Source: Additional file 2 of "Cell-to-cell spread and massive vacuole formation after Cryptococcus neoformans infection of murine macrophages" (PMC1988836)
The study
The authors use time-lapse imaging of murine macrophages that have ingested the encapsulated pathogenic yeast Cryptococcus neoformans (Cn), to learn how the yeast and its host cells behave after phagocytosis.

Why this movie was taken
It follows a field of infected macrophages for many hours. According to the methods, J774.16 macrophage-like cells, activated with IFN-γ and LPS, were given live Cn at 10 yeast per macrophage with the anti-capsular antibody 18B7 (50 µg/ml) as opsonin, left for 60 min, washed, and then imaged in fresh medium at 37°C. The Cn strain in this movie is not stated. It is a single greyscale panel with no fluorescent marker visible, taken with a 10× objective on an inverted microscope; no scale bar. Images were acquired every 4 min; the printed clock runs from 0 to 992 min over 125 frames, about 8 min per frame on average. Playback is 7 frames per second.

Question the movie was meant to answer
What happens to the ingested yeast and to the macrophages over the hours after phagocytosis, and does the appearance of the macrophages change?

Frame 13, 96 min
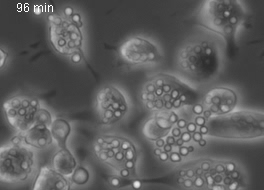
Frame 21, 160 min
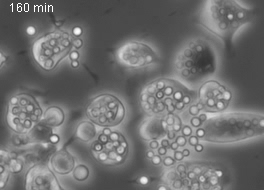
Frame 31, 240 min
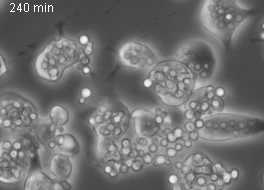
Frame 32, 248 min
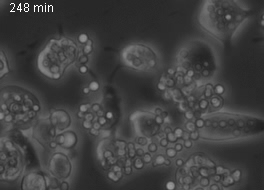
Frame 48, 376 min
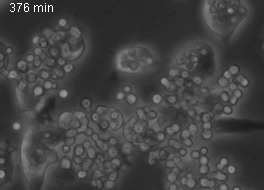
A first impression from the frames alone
Heavily loaded hosts lose their yeast in bulk within about 100 min of one another, leaving bounded bodies beside the clusters. Seen: after almost 4 h with cargo retained, at least five hosts change from sharply bounded and yeast-filled to an exposed cluster beside a smaller smooth body, each often within 8-16 min, from about 232 to 328 min. The upper-left host is clearest: full at 280 min, a yeast-poor dome beside a spreading cluster at 304 min. Known: non-lytic expulsion of Cryptococcus occurs in other work. Inference: expulsion of a shared phagosome is likelier than lysis. The clustering in time suggests a common clock from synchronized uptake, a load threshold, a signal between neighbours, or an outside trigger; illumination also dims at about 248 min, after the first event.

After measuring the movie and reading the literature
Packed macrophages release their yeast within about 80 minutes
In one field, 7 of 13 yeast-carrying immune cells let go of their cargo one after another between about 4 and 5 hours of filming, an escape that the paper already reports for many cells without remarking on how closely the escapes cluster in time.

First, what could not be tested: there is no viability dye, no membrane marker and only one field, so host survival and the cause of the clustering are inferences.

The observation holds. Of 13 yeast-carrying macrophages, 7 keep their yeast inside a sharp outline for nearly four hours and then open in turn: lower central (224-240 min), upper central (232-248), large (240-248), lower-left edge (about 256-272), lower right (264-280), left (272-280) and upper left (296-304). They span about 68 min. An eighth, on the right, opens too gradually to date. Of the other five, one has loose yeast from the start, three open or are overrun only after about 460 min, and the spindle host's outcome is unclear. My automatic change signal supports some of these times and fails for the left and large hosts.

The picture dims in one step between 240 and 248 min without a shift. After normalising brightness the openings remain, on both sides of the step, and the first precedes it. The dimming did not create them, though a disturbance to the dish around then cannot be excluded.

The release is already in the source paper. The caption says multiple macrophages extrude yeast and each then forms a massive vacuole; Figure 3 is the upper-left host of this movie, with the dome at 304 min marked as a nascent vacuole. That body lasts for hours, which favours extrusion over lysis, but I could follow only this one of the seven well.

The tight timing is not discussed there. A risk doubling with the yeast would give a spread (SD) above 130 min, against 25 observed, but that comparison uses only hosts in the cluster. A fixed load threshold fits only with fast doubling and similar loads. Load itself did not predict order: within six hosts the fuller ones tended to open later, not significantly, and including two late hosts gave only a weak opposite trend. Host size did not predict order, and no spatial wave was detected, all with little power. Uptake in one 60 min pulse remains the simplest account; a shared clock, an unrecorded disturbance and chance selection of this field are open.

The nearest timing study found stochastic intervals among 139 exits; my searches found no report of a field-wide wave. Many fields under constant light, with a viability dye and yeast counts per host, would decide it. Verdict: known extrusion, reported in the source, with an unremarked and probably ordinary clustering in time.

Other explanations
1. Lysis as the main route: about 20%. For: most bodies cannot be followed after about 340 min; no dye. Against: bounded bodies remain after release and the upper-left one is followed for hours.
2. Outside trigger as cause of the clustering: about 15%. For: the exposure step lies inside the cluster, so someone or something changed the settings then, and only the first event clearly starts before it. Against: that first event; events continue for about 50 min after it; three hosts in the same field open much later. The brief dim frame at 96 min was followed by no wave. An earlier unrecorded disturbance cannot be excluded.
3. Neighbour signal: about 8%. For: the first two hosts touch and the third is close. Against: Mantel rho -0.06, p 0.59; nearest-earlier distance 61 vs 68 px, p 0.09; n=8, low power.
4. Chance, or a window picked after the fact: about 17%. For: one field, 7 of 13 hosts, the rest spread over hours. Against: a uniform-time null is rejected in 20,000 draws and a hazard doubling with the yeast gives SD 131-199 min against 25; but both nulls use only the hosts that fell in the cluster (plus one in the uniform test), so they overstate the case.
5. Exposure change making intact hosts merely look open: under 3%; openings are present after normalisation and on both sides of the step.

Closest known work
Nearest: PMC1988836 (source, opened): same movie, extrusion by multiple hosts and the following vacuoles; what is left as new is only the tight timing in 7 of 13 hosts. PMC9302974 (opened): times of 139 exit events over 12 experiments, not normally distributed, intervals judged stochastic; nearest on timing, but in primary macrophages and without a test for a wave within one field. PMC2920849 (opened): expulsion by fusion of phagosome and plasma membrane, simultaneous loss of dextran and yeast within a cell; no between-cell timing in the passages read. PMC2670303 (opened): human monocytes, budding every 2-3 h and then extrusion; nothing on synchrony found. PMC1976318 (opened): expulsion in 47 of 177 infected human macrophages; nothing on clustering found. PMC5875765 (opened): vomocytosis at once or a few hours after uptake, mean 41.55% over 18 h. PMC6021110 (opened): first budding peaks at 4-6 h, uptake may be asynchronous. PMC6935858 (opened): in amoebae a vomocytosis-like route called stochastic over several hours. All but the source read by passages. The 2006 Current Biology extrusion reports were seen only as references.

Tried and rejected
Exposure step as the cause of the appearance: rejected. Stage jump at 248: rejected. Spatial wave: not detected, low power. Fuller or larger hosts release first: not detected, trend within the six goes the other way. Decorrelation as event detector: agrees in some hosts, fails in the left and large hosts. Dot counts as absolute load: scale-dependent and incomplete in packed hosts, used only as a rough index. Textured area: does not isolate the events.

